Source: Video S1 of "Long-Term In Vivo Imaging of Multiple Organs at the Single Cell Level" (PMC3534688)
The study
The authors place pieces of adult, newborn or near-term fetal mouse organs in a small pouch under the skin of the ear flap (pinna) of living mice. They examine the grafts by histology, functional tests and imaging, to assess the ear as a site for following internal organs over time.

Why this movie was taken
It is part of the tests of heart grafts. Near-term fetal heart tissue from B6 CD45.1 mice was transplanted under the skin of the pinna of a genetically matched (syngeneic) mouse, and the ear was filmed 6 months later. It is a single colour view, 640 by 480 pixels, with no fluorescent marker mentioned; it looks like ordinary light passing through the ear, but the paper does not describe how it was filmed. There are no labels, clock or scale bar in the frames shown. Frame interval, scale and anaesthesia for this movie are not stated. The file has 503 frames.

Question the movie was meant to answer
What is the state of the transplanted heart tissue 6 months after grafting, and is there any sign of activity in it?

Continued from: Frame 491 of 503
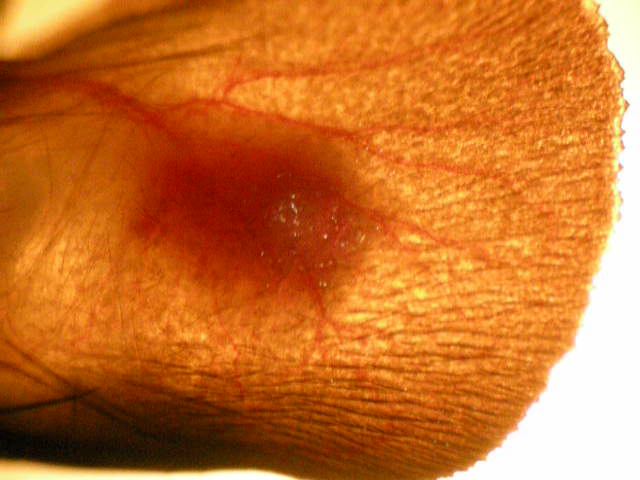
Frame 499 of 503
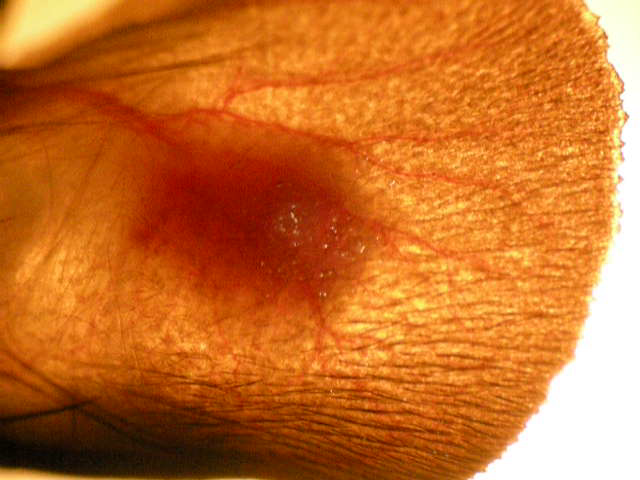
The mouse's ear keeps drifting toward its lower margin, in small steps to about frame 495 and again from 496 to 498, with almost no net movement toward or away from its base. Crossing hairs at the ear base, the host vessel fork, the graft and the lower margin advance together by broadly similar amounts. One-way travel sustained since about frame 487 suits a slow change of head posture at least as well as a single breath.

The graft stays at rest. Its base-facing tip keeps its relation to nearby skin and to its distal end, so coupled cardiomyocytes do not shorten the mass. It continues to darken very slightly, and has now become nearly as dense as in the opening frames, when the ear lay in a similar position. That match suggests the slow paling and darkening through the movie tracks the angle of the ear to the light, and not blood leaving or refilling the graft. The filled host vessels and the beat at 470 together fit a surviving, contractile graft in a pause.

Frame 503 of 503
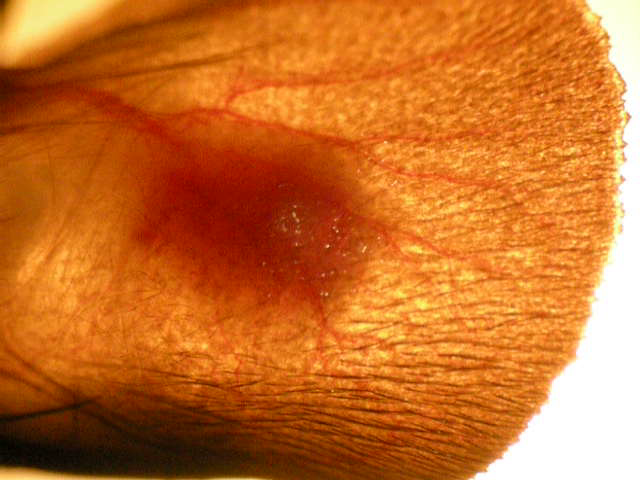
The mouse's ear nearly comes to rest, with only a slight slip away from its base. Crossing hairs, host vessels, graft and free margin share this small step, again pointing to the head or body carrying the pinna. The graft's base-facing tip and distal end keep their spacing, so the movie ends in a pause, 33 frames after the beat at 470 and well within the graft's range.

Six months after grafting, the tissue persists as a dense, discrete mass beside filled host vessels in intact-looking skin, and it contracts. Ten brief shortenings of nearly equal size appeared, at frames 5, 31, 83, 174, 223, 305, 328, 370, 402 and 470. Each drew opposite sides of the graft together and tugged the distal ear toward it, which breathing, head movement and host pulse would not do. Living, coupled cardiomyocytes must remain, and something in the graft must still excite them. Genetic matching probably helped by limiting rejection. The gaps, 23 to 91 frames, are too uneven for a steady pacemaker capturing the muscle every time.

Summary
Fetal heart tissue can beat without nerves if cells able to fire spontaneously survive and gap junctions spread their excitation through living cardiomyocytes; it also needs host blood, and genetic matching should limit rejection. Six months after grafting, the tissue persists as a discrete, strongly absorbing mass from frame 1 to frame 503, with filled host vessels at its border and finer branches on its distal and lower sides, although flow is not resolved.

The graft contracts ten times, peaking at frames 5, 31, 83, 174, 223, 305, 328, 370, 402 and 470. Each time its base-facing border draws in by about 4% of graft length, its two long edges converge, its middle transmits 10 to 12% less light, and the distal ear is tugged toward it. Shortening takes about two frames and re-extension about three. Separately, the mouse moves its whole ear: large swings at the start, recurring excursions mostly 13 to 22 frames apart that are probably breaths, a large shift from 422 to 444, and a return toward the lower margin through 499. These carry hairs, vessels and graft together without deforming the graft.

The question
Yes: the graft is alive and active. Brief, repeated convergence of its opposite sides is what coupled cardiomyocytes do when they shorten, and it continues when the ear's own motion is taken out. Host pulse would push borders outward, and the beats fall at no fixed point in the ear's excursions, so neither pulse nor breathing explains them. The beating is irregular, with gaps of 23 to 91 frames. Because the frame interval is unknown, I cannot give a rate; there is about one beat to every three of the breath-like excursions. The same kind of tissue under the kidney capsule beat regularly, at about 70 per minute, for up to 12 months (PMC3285614), so survival of contractile muscle at six months is plausible. The movie does not show whether the contraction pumps blood.

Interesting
1. The beats are uneven in time but nearly equal in size, after short gaps (328) and long ones (174, 305). Muscle strength therefore looks preserved, and impulse generation or conduction looks unreliable, perhaps because few pacemaker cells survive or scar blocks some impulses. Cultured neonatal or fetal mouse heart cells also fire at irregular intervals, with a shifting origin (PMC9541716). I am confident of the pattern, not of its cause. A surface electrogram or calcium imaging would show whether impulses arise and fail to spread, or do not arise.

2. Each beat makes the graft darker instead of paler. Muscle gathering into a thicker layer would do this; visible emptying of a blood-filled chamber should do the opposite. The mass may therefore contract without ejecting much blood. My confidence is moderate, since tissue also moves across the light path. Laser speckle flow imaging timed to the beat would test it.

3. Host vessels converge on the graft and branches leave it distally (frames 1, 503). Sustained contraction at six months makes a real blood supply likely, but vessels that merely pass over cannot be told from joined ones. In another movie of this study, EGFP donor tissue (heart or kidney, the caption does not say which) borders dextran-filled vessels nine weeks after grafting. Intravenous dextran with donor-specific endothelial labelling would settle it for this graft.

